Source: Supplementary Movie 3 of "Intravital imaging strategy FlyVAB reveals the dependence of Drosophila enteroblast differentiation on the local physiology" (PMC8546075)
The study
The authors built a 3D-printed holder that gently compresses a living adult fly, so its posterior midgut can be imaged through the ventral abdomen cuticle, made transparent with hyaluronic acid. CO2 is delivered to reduce movement. They use it to follow intestinal stem cells (ISCs) and their daughters, the enteroblasts (EBs).

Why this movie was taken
To test whether the holder is suitable for short-term live imaging of fast changes. Uninjured adult females, about 5-6 days old (text and methods differ). esg-Gal4, which labels ISCs and EBs, drives a red marker (tdTomato in the methods and movie legend) and the calcium sensor GCaMP6s (green, brighter when calcium rises). Single panel, confocal, 20x objective; each time point is a 6 µm stack of 4 slices (how they were combined is not stated). 354 time points, about 2.4 s apart by the printed clock, which runs to about 14 min; the paper says 10 min. Scale bar 20 µm.

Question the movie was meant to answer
Can calcium signals be followed in esg-labelled cells of the living midgut, and how do they behave over minutes?

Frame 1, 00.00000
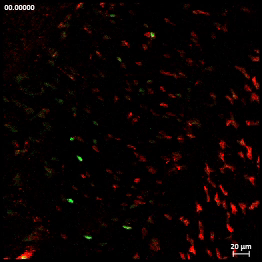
The posterior midgut is a one-layer epithelium of large absorptive enterocytes and scattered enteroendocrine cells, renewed by small basal intestinal stem cells (ISCs). ISCs divide to renew themselves and produce enteroblasts (EBs), which mature into enterocytes. Here esg-Gal4 labels ISCs and EBs alike, so tdTomato marks where these progenitors are and GCaMP6s reports their cytosolic calcium, but neither tells the two types apart. The dark spaces between them are probably mostly unlabelled enterocytes. In other fly gut work, calcium leaves the ER through IP3 receptors and is pumped back by SERCA, and the pattern of these signals influences ISC proliferation. The movie asks whether such signals can be followed in an intact, uninjured fly.

At this instant most progenitors sit at low calcium: tdTomato shows many single cells and small clusters, some elongated or with short processes, yet only about half a dozen shine strongly with GCaMP6s. These are scattered, and their neighbours stay dim, so calcium appears to be controlled largely cell by cell. The densely packed, strongly tdTomato-positive cells in the close-up show almost no GCaMP6s signal. One frame cannot separate a brief spike from sustained calcium, and sensor expression or depth may add to the differences.

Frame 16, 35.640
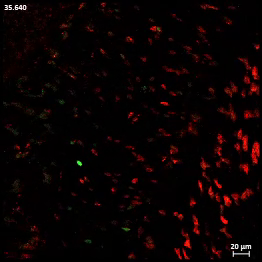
Most progenitors that began with high calcium are bringing it down together, while the brightest one raises it again. In the lower left, one cell halves its GCaMP6s signal in about 12 seconds and is near background by 24. A small cell above it, one of the two cells below it and the bright cell of the upper tdTomato-positive pair halve in about 20 seconds. A weakly raised cell of an elongated pair fades too. The other cell below keeps well over half its signal at 35 seconds. Declines that all begin with the recording suggest a shared earlier trigger, perhaps handling or compression. SERCA refilling the ER, perhaps with export across the plasma membrane, probably drives the falls, but the movie cannot show the route.

The long-active progenitor dips by about a quarter, then jumps to its highest level within seconds at about 0:31. Its tdTomato and that of its neighbours stay steady, so bleaching or a focus change is unlikely and a new pulse of release or entry is probable. The densely packed progenitors still show almost no GCaMP6s signal. Groups of cells shift by several micrometres in different directions, keeping their neighbours, so the gut is probably being deformed by muscle or body movement rather than progenitors migrating.

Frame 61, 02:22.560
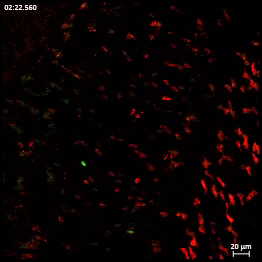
The long-active progenitor is not on a steady plateau but pulses. Its GCaMP6s signal sinks slowly from its peak at about 0:36 to roughly a third by 1:42, then jumps from about half to nearly full strength in a single 2.4-second step just before 1:59, and is sinking again by 2:22. The tdTomato of this cell and its neighbours barely changes across the jump and the tissue does not shift there, so a focus change is unlikely. An abrupt rise followed by a slow fall fits a burst of release, or entry, that SERCA and export then clear over tens of seconds. A cell below it is almost dark by 1:56, rises from 2:01 and is still climbing at 2:22. Its own tdTomato dips briefly around 1:56, so movement may sharpen the start of this rise but not the twenty-second climb.

Other transients simply end: another low-lying cell fades almost completely by about 1:30 and the cell in the upper pair also goes dim, with neither clearly rising again. The densely packed progenitors remain quiet throughout, keeping their neighbours while the tissue around them deforms by several micrometres. Calcium activity therefore stays confined to a few cells.

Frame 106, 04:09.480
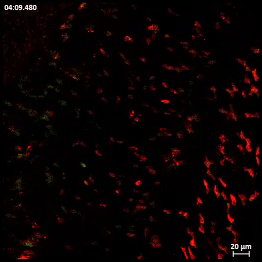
The two most active progenitors pulse once more and then bring their calcium down. The long-active one sinks to about half by 2:42, jumps back to nearly full GCaMP6s strength by 2:46, holds it until about 3:20 and declines over nearly a minute to a weak signal at 4:09. Its rises at about 0:31, 1:59 and 2:44 are each abrupt and each followed by a slower fall, as repeated release against SERCA re-uptake would give. The lower one peaks at about 2:46, is fading by 3:15 and is nearly dark by 3:34, while its tdTomato persists, so calcium itself probably fell.

Activity begins elsewhere as they end. Between about 3:10 and 4:00 a slender cell in the lower left brightens modestly and fades, while the dim progenitor beside it does not follow. Its tdTomato is too weak to check focus, but its neighbours stay in view. At 4:02, GCaMP6s rises in a tdTomato-positive cluster farther into the lower left, arguing against simple sensor bleaching. The densely packed progenitors remain quiet, shifting back and forth by a few micrometres with their neighbours as the gut moves.

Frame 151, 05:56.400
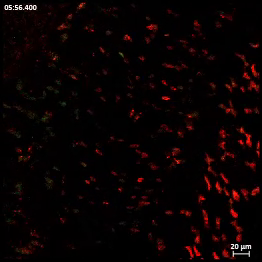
A progenitor that was weakly raised at the start, and then silent for minutes, fires a stronger calcium transient. In the upper middle of the field, one cell of an elongated tdTomato-positive pair lifts slightly at 4:52, jumps about fourfold in GCaMP6s between 5:11 and 5:16, peaks near 5:33, is at half by 5:49 and has clearly faded by 5:56. A small step followed by an abrupt rise and a slower fall is expected if release, through IP3 receptors or the ryanodine receptors also implicated in fly ISCs (PMC5451214), is followed by SERCA re-uptake, although the sensor's own decay adds some lag. Its closely apposed partner stays dim, so the signal does not visibly spread even between touching cells.

The lower-left cluster holds calcium up for longer: its GCaMP6s signal is strongest near 4:50, weakens from about 5:02 and is almost gone by 5:30. Gaps at 4:19 to 4:26 and around 5:25 to 5:33 are uninterpretable, because each time the local tissue is pulled about 10 µm aside and tdTomato largely drops out too. The long-active progenitor stays low without rebounding, and the densely packed progenitors remain quiet.

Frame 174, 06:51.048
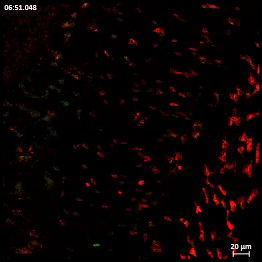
A progenitor that had high calcium at the start is raising it again. The small elongated cell near the lower edge, one of those that faded in the first minute, stays faintly visible in place through the quiet minutes. It begins to brighten in GCaMP6s at about 6:44 and by 6:51 is by far the brightest source, still climbing. A steady climb over successive time points suggests continuing release from the ER, or entry, rather than one instantaneous burst. The cell and its nearest neighbours move only a micrometre or two meanwhile, so drift into focus is unlikely, though its tdTomato is weak. How long the rise lasts is not yet known.

The elongated pair's transient ends gradually: the active cell keeps a weak GCaMP6s signal to 6:51, and its partner never visibly responds.

Between 6:41 and 6:51 the densely packed progenitors are carried roughly 8 to 10 µm, while cells at the far left barely move. Their GCaMP6s stays low, so this deformation evokes no visible calcium response in them.

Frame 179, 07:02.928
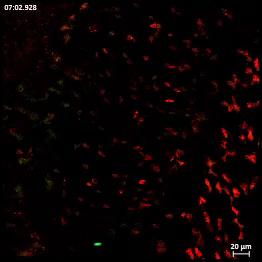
The progenitor near the lower edge is completing its calcium rise. Its GCaMP6s signal more than doubles after 6:51, levels off by about 6:58 and is still at that level at 7:02, so the climb from its first brightening takes about 14 seconds. GCaMP6s generally responds to a rise much faster than this, so the slow climb probably reflects release, perhaps through IP3 receptors, or entry that keeps outpacing SERCA re-uptake. The cell moves only a micrometre or two and stays bright at every time point. This makes a passing focus change less likely, though its tdTomato is too weak to exclude one. No nearby progenitor brightens with it.

The elongated pair's active cell is now barely above its surroundings, so that transient has essentially ended.

Meanwhile the gut swings the densely packed progenitors back about 13 to 17 µm, opposite to their movement before 6:51, while cells at the far left move only 2 to 3 µm. Visceral muscle contracting and relaxing probably drives this reversal. The cells keep their neighbours and stay low in GCaMP6s, so this larger deformation again triggers no visible response.

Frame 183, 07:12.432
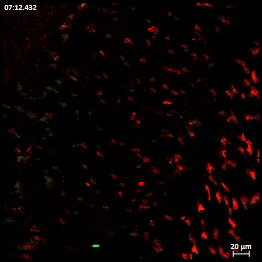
The progenitor near the lower edge is now holding its calcium high rather than climbing further. Its GCaMP6s signal stays strong at every time point to 7:12, so calcium has been elevated for at least 20 seconds since the clear rise at 6:51. Release or entry is probably now roughly balanced by SERCA re-uptake and export, although a saturated sensor or display would also look flat. The cell drifts about 3 µm without losing its signal, and no neighbour brightens, so the activity still appears confined to one cell.

The gut reverses again: the densely packed progenitors swing about 10 to 15 µm back in the direction they took before 6:51, farthest toward the lower outer side of the group, while cells at the far left barely move. The group is therefore oscillating rather than being carried steadily away, as expected of rhythmic contraction by the visceral muscle or body wall. Some cells look more slender by 7:12, probably from passive stretching or tilting as the tissue swings, though movement during scanning could distort them. Their order is preserved and their GCaMP6s stays low, so the repeated deformation still evokes no visible calcium response.

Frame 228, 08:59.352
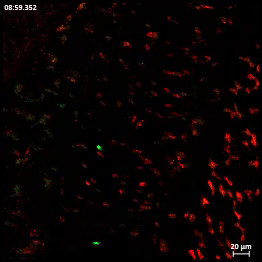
A second progenitor has now switched to high calcium while the one near the lower edge keeps its own calcium elevated. The new cell, about 115 µm away, is a dim body that stays in place until it brightens about eightfold in GCaMP6s within a single 2.4-second step at 7:55, with no tissue jump. It keeps strengthening for a few seconds and is still bright at 8:59, so the high state lasts at least a minute. So abrupt a start suggests sudden release or channel opening. The tdTomato-positive cell beside it is visible before and after without brightening in GCaMP6s, which makes a focus change unlikely and again suggests little spread between close neighbours.

The lower-edge progenitor has now stayed raised for over two minutes, but not evenly: it sinks to about half by 8:36 and is back near its earlier level by 8:50. Emptying a finite ER store once would probably not do this, so repeated release or calcium entry likely sustains it. The large gap between the two cells and their staggered onsets suggest independent triggers.

The densely packed progenitors shift back and forth by several micrometres with their neighbours and remain quiet.

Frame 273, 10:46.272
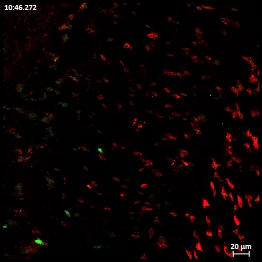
Calcium activity is now moving to a new set of progenitors in the lower left. One cell begins brightening in GCaMP6s at about 9:55 and is clearly raised by 10:46, while the dim progenitor beside it does not follow. A second, among tdTomato-positive cells, is already strong when its tissue swings back into view at 10:20 and is the strongest source by 10:46. A third, at the edge of the field, appears at 9:48, disappears at 10:06 to 10:13 just when the local tissue is pulled about 15 µm aside, and is bright again by 10:46, so its gap is probably movement.

The first and third each lie about 45 µm from the second, and about 75 µm from each other; many progenitors around them stay dim, so no spreading wave is visible. Their close timing could be chance, a shared local cue such as this deformation, or a regional focus change.

Meanwhile the lower-edge progenitor dips at 9:34, during a similar pull, partly recovers by 9:54 and is faint by 10:46, ending nearly four minutes of mostly high calcium. The cell that switched on at 7:55 remains high after almost three minutes, so sustained elevations end on individual schedules. The densely packed progenitors stay quiet as the gut swings them back and forth roughly every 24 seconds.

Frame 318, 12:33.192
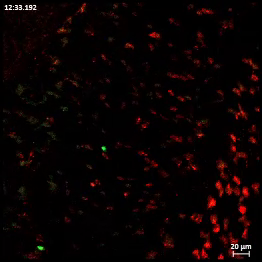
Calcium activity in the lower left has narrowed to one sustained cell, while the progenitor that switched on at 7:55 is still high after more than four and a half minutes, the longest elevation so far. Of the three newly active progenitors, the one that began brightening at about 9:55 fades by 11:05 and is lost by 11:21, and the one at the field edge is gone from 10:51, when its tissue is pulled aside, and does not return. The third keeps a strong GCaMP6s signal to 12:33, except at 10:53 to 10:58 and 11:39 to 11:46, when it nearly vanishes. Each time the local tissue is pulled about 15 µm and nearby tdTomato goes too, while the 7:55 cell farther away keeps its brightness. Full signal returns within seconds, so these gaps are tissue movement rather than re-uptake. Continued release or calcium entry probably sustains both cells.

The densely packed progenitors look broader at 11:57, slimmer at 12:16 and broader again at 12:33, while keeping their order and low GCaMP6s. The tissue swings to and fro with a period of about 24 seconds, so this is probably passive deformation, tilting or scan distortion driven by rhythmic gut movement, rather than active shape change.

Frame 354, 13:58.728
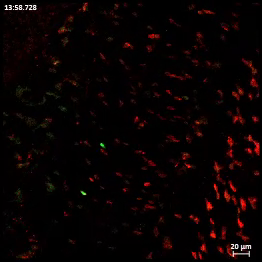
Calcium activity passes from one progenitor to another that is not its neighbour. The sustained lower-left cell keeps a strong GCaMP6s signal until 13:01 and is hidden while its tissue is pulled aside at 13:06 to 13:11. When it returns it has less than half its former signal, which sinks to a faint glow by 13:44, ending about two and three-quarter minutes of high calcium. Nearby tdTomato-positive cells return with it, so re-uptake or export probably overtook release or entry. About 75 µm away, another progenitor brightens about fourfold within one time step at 13:25 and is still stronger at 13:58. A weakly tdTomato-positive cell already sat there at 12:33, which favours a real calcium rise over movement into focus. The adjacent tdTomato-positive pair stays dim.

The cell that switched on at 7:55 is still high after six minutes, so its full duration is unknown. The densely packed progenitors broaden at 13:44 and slim again by 13:58 while staying quiet, supporting passive deformation. Over 14 minutes, these uninjured progenitors show sparse, mostly asynchronous calcium elevations lasting from tens of seconds to minutes; whether they influence division or fate cannot be judged here.

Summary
ISCs and EBs renew the midgut epithelium. Here tdTomato marks both, and GCaMP6s reports their calcium, which other fly gut work links to IP3- or ryanodine-receptor release, entry and SERCA re-uptake. At 00:00 several scattered progenitors had high calcium, and most declined together within half a minute. One pulsed, jumping up abruptly at about 0:31, 1:59 and 2:44 and sinking slowly between, then was weak by 4:09. A slender cell rose modestly from 3:10 to 4:00. One cell of an elongated pair, weakly raised at the start, fired again, peaking at 5:33. The lower-edge progenitor rose over about 14 seconds from 6:44 and stayed mostly high until after 10:10. Another switched on within one time step at 7:55 and was still high at 13:58, six minutes later. From about 9:50, activity appeared in lower-left cells, one lasting until after 13:01. A further cell brightened abruptly at 13:25. Close neighbours usually stayed dim and no spreading wave was visible. Repeated release or entry outlasting removal probably explains the long elevations, but the movie cannot show the route. The densely packed progenitors stayed quiet while the gut swung them to and fro about every 24 seconds.

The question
The movie answers this partly. Calcium can be followed in individual esg-labelled cells over minutes: the lower-edge cell is high at 7:02 and 8:59 and gone by 13:58, while the 7:55 cell is high at 8:59 and 13:58. Signals are sparse and mostly asynchronous, lasting from tens of seconds to six minutes. In explanted middle midguts, progenitors also oscillate, on average about once in 140 seconds, and enterocyte waves do not pass through them (PMC9450890). New bright cells late on argue against bleaching as the main cause of the falls. Recurrent pulls of the lower-left tissue, about 9 to 18 µm and mostly 35 to 90 seconds apart, make some cells vanish for several seconds, as at 4:26 and 11:40, so gaps there are not calcium. Weak tdTomato in several active cells limits correction. ISCs cannot be distinguished from EBs, and one fly gives no general rates.

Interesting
1. Eight to ten progenitors are raised at 00:00, against five at most after the first minute, and most initial signals start falling together. Mounting, compression or CO2 might trigger early activity that settles. Low to moderate confidence, since only one fly was seen. Test: record several flies for longer, varying compression and CO2.

2. The densely packed progenitors stay low even when swung 10 to 17 µm around 7:00. Elsewhere, calcium rises tended to begin within about 20 seconds after a lower-left pull, but only at the edge of what chance would give, and movement can bring cells into view. Other work finds Piezo-dependent, mechanically induced transients in a subset of gut stem cells (cited in PMC9450890), so perhaps only some progenitors respond to stretch. Confident of the low signal, not its cause, because sensor level is unknown. Test: a calcium ionophore on explanted guts, then controlled stretch with Piezo knockdown.

3. Some progenitors fire repeatedly. The lower-edge cell can be followed as the same faint body from its high state at 00:00 to its rise at 6:44, and the elongated pair's cell and the long-active cell also re-fire. Repeat firing could reflect cell identity. Fairly confident of the repeats, low confidence in the cause. Test: separate ISC and EB markers such as Delta and Su(H) reporters, then lineage tracing.

